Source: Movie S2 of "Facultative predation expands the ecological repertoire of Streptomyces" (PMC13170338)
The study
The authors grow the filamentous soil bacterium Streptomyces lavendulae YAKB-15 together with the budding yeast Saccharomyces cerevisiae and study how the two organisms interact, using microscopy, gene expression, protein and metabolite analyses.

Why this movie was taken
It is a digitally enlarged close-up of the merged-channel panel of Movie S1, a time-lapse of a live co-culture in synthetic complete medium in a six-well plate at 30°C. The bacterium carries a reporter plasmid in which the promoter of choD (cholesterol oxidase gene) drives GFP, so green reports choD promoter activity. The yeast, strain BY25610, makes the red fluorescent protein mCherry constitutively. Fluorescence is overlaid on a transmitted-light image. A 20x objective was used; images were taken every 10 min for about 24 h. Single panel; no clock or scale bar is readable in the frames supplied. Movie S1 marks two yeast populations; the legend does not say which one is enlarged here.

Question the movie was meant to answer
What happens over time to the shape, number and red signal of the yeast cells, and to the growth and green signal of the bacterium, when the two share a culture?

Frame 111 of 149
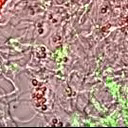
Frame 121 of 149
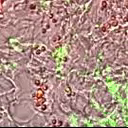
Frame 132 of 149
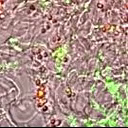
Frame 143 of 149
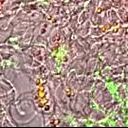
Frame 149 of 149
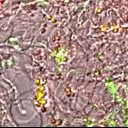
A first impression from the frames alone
Yeast that stopped at very different times gain signal in both channels within the same few hours. Frames show the lower cluster core gaining mixed signal from about frame 115, the junction group by about 127-136, and the uppermost pair and a lone cell by about 136-143. The uppermost pair never budded and lacked clear mCherry from frame 1, whereas the lower cluster lost mCherry only around frames 51-61. Inference: if time since death set the change, these groups should not brighten so close together, so a shared change in the medium, such as a fluorescent bacterial product, pH, oxidation or enzyme attack, is attractive. Broad autofluorescence alone does not explain the timing.

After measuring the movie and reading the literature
Dark yeast remains glow late in two colours
In one recording of yeast with a soil bacterium, 79 of 132 tracked yeast-like spots came to glow in both the red and green channels near the end, and in the 50 that could be timed the green glow showed no detectable link to when the spot had lost its red marker; 45 of the 132 stayed without green.

What cannot be tested comes first. There is one recording, with no axenic, killed-yeast or GFP-free control, so neither the emitter nor the role of the bacterium can be established. Death is not measured, only loss of mCherry.

Many yeast outside a protected colony lose mCherry. The first reader noticed that remains later regain mixed signal, and that groups which stopped at different times do so close together. Movie S2 is a pixel-for-pixel crop of Movie S1, whose separate green and red panels can be read for the same cells.

The observation holds. All ten chosen positions in the named groups gain green between frames 103 and 135, about five hours, and gain red, usually earlier. The junction group starts earlier than reported, and one cell of the uppermost pair may have had faint red in the first frames. Bleed-through, gain and global refocus do not explain the rise, although a joint step near frame 145 leaves some doubt.

In the wider field, 79 of 132 late red spots with no green through frame 100 reached both thresholds. In the 50 with a measurable loss time, green onset did not follow it: slope -0.04, interval -0.23 to 0.20, where a fixed delay predicts 1. Against this, looser selections gave weak positive correlations up to 0.19, late-lost cells lit nine frames later, and unlit cells drop out of the fit. A fixed delay after marker loss is unlikely, not disproved.

A shared change in the medium is only partly supported. Forty-five of 132 spots stayed without green, and a dark pair beside the brightening pair stayed dark. Lit spots lay in greener surroundings than unlit ones, so contact or local state may matter, although red timing ignored distance to green hyphae. Red and green timing were weakly linked. Some red spots in the protected-colony region also showed green. Culture age cannot be separated from light dose. Ageing or oxidising remains are the plainest fit: hypochlorite-treated yeast gains green autofluorescence in print. Bound bacterial product and lysis proteins stay open.

The paper's Fig 1 shows yellow cells at 1,490 min and a small late RFP rise, not discussed in the passages read. Late-yeast pixels are 2.6% of field green, so its totals are little affected, but late green over a single yeast should not be read as choD activity without controls.

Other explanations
1. Fluorescent bacterial product bound by remains (about 18%). For: shared schedule; red background rises (median 20 to 37, frames 73-113). Against: 45 of 132 unlit in green; no such compound shown. The paper's polyenes were detected at 340 nm; emission under 488 or 555 nm excitation not expected (established knowledge). Test not possible: conditioned medium on unlabelled killed yeast.

2. Fixed time since death (about 15%). Against: slope CI excludes 1 (n=50 of 132), and the uppermost pair waited >125 frames against about 50-85 in the lower cluster. For: looser sets give weak positive rho up to 0.19 (p 0.04); late-lost cells light 9 frames later; drift and censoring blur the test.

3. GFP and mCherry from lysis entering or sticking to remains (about 10%). For: hyphal green falls as remains rise; lit spots lie in greener surroundings; raw onset tied to distance (rho 0.44, p 0.0001). Against: spots far from green hyphae also light (63% of far, 79% of near); DoG onset not significantly tied to distance (rho 0.13, p 0.31) nor red (rho -0.01).

4. Hyphae contacting or growing into ghosts and expressing choD-GFP (about 7% as sole cause). For: a bright filament reaches the uppermost pair late; proximity results above. Against: hyphae carry almost no red.

5. Display, bleed-through or focus artefact (about 5%). Tested against in checks. Remaining doubt: local focus, clipping, and a joint step at frame 145.

Cumulative light exposure is counted inside the main reading; every cell has the same dose, and it cannot be separated without an axenic control.

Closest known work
Nearest opened: PMC6092379. S. cerevisiae treated with hypochlorite gains autofluorescence at 488/525 over 1-3 h. Same: green autofluorescence after lethal stress. Differs: chemical treatment, flow cytometry, no red channel, no bacteria. Left as new: per-cell timing in a bacterial co-culture, in both channels, with no detectable link to marker-loss time (50 cells, one recording).

PMC13170338 (opened; source): same recording; shows but, in the passages read, does not discuss the late gain.

PMC12282290 (opened): S. venezuelae has green/yellow punctate autofluorescence of unknown origin and notes filipin is fluorescent. Bacterium, not yeast remains.

PMC12634738 (opened): Streptomyces with mCherry-tagged Trichoderma; strong Streptomyces, weak fungal autofluorescence. Bulk culture, no per-cell late gain.

PMC12407279 (opened): autofluorescence rises over repeated imaging of tissue. Bears only on light dose.

PMC7718758 (not opened; abstract): cumulative light dose sets growth harm in yeast.

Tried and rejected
- mCherry into green and GFP into red: rejected.
- Exposure, gain or autoscale: rejected for the long rise, since hyphae and colony dim while remains brighten; a joint step at frame 145 remains.
- Global refocus: rejected by steady sharpness and box sums; local focus not tested.
- Half-maximum onset: set aside, biased late because the movie ends mid-rise; absolute thresholds used.
- Unrestricted spots: contaminated by hyphae over cells (onsets from frame 71); they give weak positive rho, reported above.
- Local green as predictor: raw onset rho -0.48 to -0.55 and distance rho 0.44; 0.13 with local contrast and -0.01 in red. Not fully resolved.
- Positive control: loss times agree between neighbours (rho 0.31), so the measure carries signal, though noisy.

